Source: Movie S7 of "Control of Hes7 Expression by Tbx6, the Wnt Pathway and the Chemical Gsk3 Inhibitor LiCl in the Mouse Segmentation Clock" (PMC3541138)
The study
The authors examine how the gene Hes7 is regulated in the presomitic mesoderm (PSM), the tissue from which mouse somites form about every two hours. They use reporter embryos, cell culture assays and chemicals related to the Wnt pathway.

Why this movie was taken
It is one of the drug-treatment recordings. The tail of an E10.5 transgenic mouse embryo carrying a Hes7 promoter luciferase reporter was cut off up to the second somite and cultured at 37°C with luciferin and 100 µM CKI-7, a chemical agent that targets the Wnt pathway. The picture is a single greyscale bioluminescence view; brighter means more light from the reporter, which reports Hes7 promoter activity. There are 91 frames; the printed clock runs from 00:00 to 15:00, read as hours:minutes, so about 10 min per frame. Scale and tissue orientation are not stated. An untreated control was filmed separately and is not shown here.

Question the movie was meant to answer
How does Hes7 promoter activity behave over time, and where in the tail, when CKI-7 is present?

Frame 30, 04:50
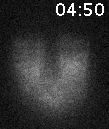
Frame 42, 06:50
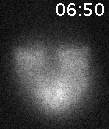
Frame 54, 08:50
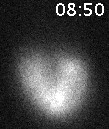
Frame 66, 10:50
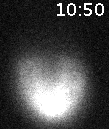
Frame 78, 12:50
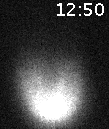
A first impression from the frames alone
The posterior-anterior amplitude gradient inverts during culture: the second wave grows as it moves forward, while later pulses are strongest at their origin and fade forward. Seen: in the second cycle the tail bud and posterior V are barely above residual light (03:50-04:30), yet the paired PSM domains they lead into become the brightest cells (05:00-06:00). By the fourth and fifth cycles (09:50-14:00) the tail bud saturates while the PSM ahead stays moderate and forms no clear separate domain. Known: phase, period and expression level all vary along the PSM, and Wnt, Fgf, Tbx6 and Notch inputs differ between tail bud and anterior PSM. Inference: the two regions may depend on different promoter inputs that change separately over time under CKI-7. For example, the tail-bud input could recover while a forward input, such as Notch or Tbx6, weakens. Strong tail-bud output late in the movie is therefore not enough to produce a strong forward wave. The untreated control still lights paired domains late, so the PSM part may be drug-related.

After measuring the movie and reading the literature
Late clock pulses fade before reaching front tissue
In one mouse tail cultured with the drug CKI-7, an early wave of clock-gene light got brighter as it moved forward while later waves were brightest where they began, but the early growth can be explained by the whole tail brightening while the wave was travelling, and another tail given a different drug shows the same switch.

What cannot be tested comes first: there is one CKI-7 movie, no molecular readout and one embryo per condition, so neither a drug effect nor the proposed Notch or Tbx6 change can be established.

Each pulse of the mouse segmentation clock starts in the tail bud and travels forward along two arms of presomitic mesoderm (PSM). The first reader saw an early pulse brighten as it advanced, while later ones were brightest at their origin. I followed three pulses per arm and compared the front with the tail bud where each pulse began.

The description is right in this tail, on 2 of 2 arms. Moving the measuring positions and times 400 times never removed the switch: median ratios run 1.48, 0.92, 0.66 on the left and 1.68, 1.02, 0.72 on the right. The middle pulse is close to parity. The last value is an upper limit because the tail bud is clipped. The last forward pulse rises only about 1.05-fold above its trough.

The early forward growth has an ordinary reading. The tail bud doubles in brightness while that pulse is travelling (95 to 189). Allowing for this brings its ratio to about 1.0-1.1. Similar brightening occurs in the control, 20 mM LiCl and XAV939 movies, and in the paper's own kymograph, but not in 40 mM LiCl. The right front does still outshine the tail bud in the same frame (1.23). The late fall survives the correction (last/first 0.62-0.66).

The raw switch recurs robustly in 1 of 4 other oscillating movies, 1 µM XAV939, which the paper calls normal. It is partial in the control and 20 mM LiCl and absent in 40 mM LiCl. After correction, the decline is robust in CKI-7 and XAV939 and in none of the other three. That pattern hints at Wnt inhibition, but the XAV939 front recovers in its next pulse, and at one position 40 mM LiCl, a Wnt activator, also declines. The control keeps about 1.5-fold pulses at the end, so shortening of the arms alone does not explain the damping here. Explant decline, tail-to-tail variation and scatter remain open.

The paper uses this movie only for period (Fig. S8). The nearest opened work, PMC2686089, found slower cycling and lower Wnt targets after 4 h in 100 µM CKI-7. What is left as new is the amplitude pattern over 15 h, in one embryo. Replicate unclipped vehicle and CKI-7 recordings past 10 h would decide the matter.

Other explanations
A. Drug-related, region-specific loss of forward response (reader's Notch/Tbx6 idea), about 15 %. Needs replicate CKI-7 and vehicle tails and stains for Tbx6, Lfng and cleaved Notch; none can be run here. For: time-matched decline in CKI-7 and XAV939, both Wnt antagonists, not robust in the control (last/first 0.90 and 0.92, ranges crossing 1). Against: one embryo each; XAV939 front recovers by 09:20-10:00 (position 0.6: 187-192 against tail bud 155-139); at position 0.6 alone 40 mM LiCl, a Wnt activator, also declines (0.69 to 0.51) and so does the control right arm (1.11 to 0.86).
B. Variation between tails, viewing angle or declining health, about 20 %. For: control arms differ (last ratio 0.81 left, 0.64 right); S7 dims at the end. Not excluded.
C. Clipping or scatter as sole cause, about 5 %. Clipping biases the other way. Scatter was not modelled; it may fill PSM troughs and flatten the last pulse.

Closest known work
PMC2686089 (opened), nearest: 100 µM CKI-7 in mouse half-tails for 4 h lowers Lef1 and Axin2 and lengthens Lfng and Hes7 periods while cycling continues; 200 µM severely reduces expression. Same drug and tissue. Left as new: amplitude along the axis over 15 h, in one embryo.
PMC3541138 (opened): source; same movie, period only.
PMC5869006 (opened): Notch, Fgf and Wnt-pathway inhibitors dampen Hes7-luciferase in stem-cell PSM tissue; whole-colony signal, other drugs.
PMC11643631 (opened): zebrafish oscillations slow and rise in amplitude on leaving the tail bud; no inversion.
PMC8048467 (opened): review; passages read hold nothing on this.
Searches 18-20, 26-28, 31, 32 gave no report of an inverted amplitude gradient under CKI-7, judged from titles and openings.

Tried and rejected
Same-frame ratios alone: they mix pulses. Fixed-column kymographs: blurred by shortening. Peak-finding on the clipped tail bud: replaced by flanks and clipped area. Clipping as cause of the inversion: biases the other way. Inversion unique to CKI-7: rejected, XAV939 gives a larger raw one. My earlier statements that only CKI-7 and XAV939 decline after time-matching, and that most explants brighten alike, were too wide: the first holds for the robustness test, not at every single position, and 40 mM LiCl does not brighten. Not run: scatter model; Movie S4 (five-movie limit reached).

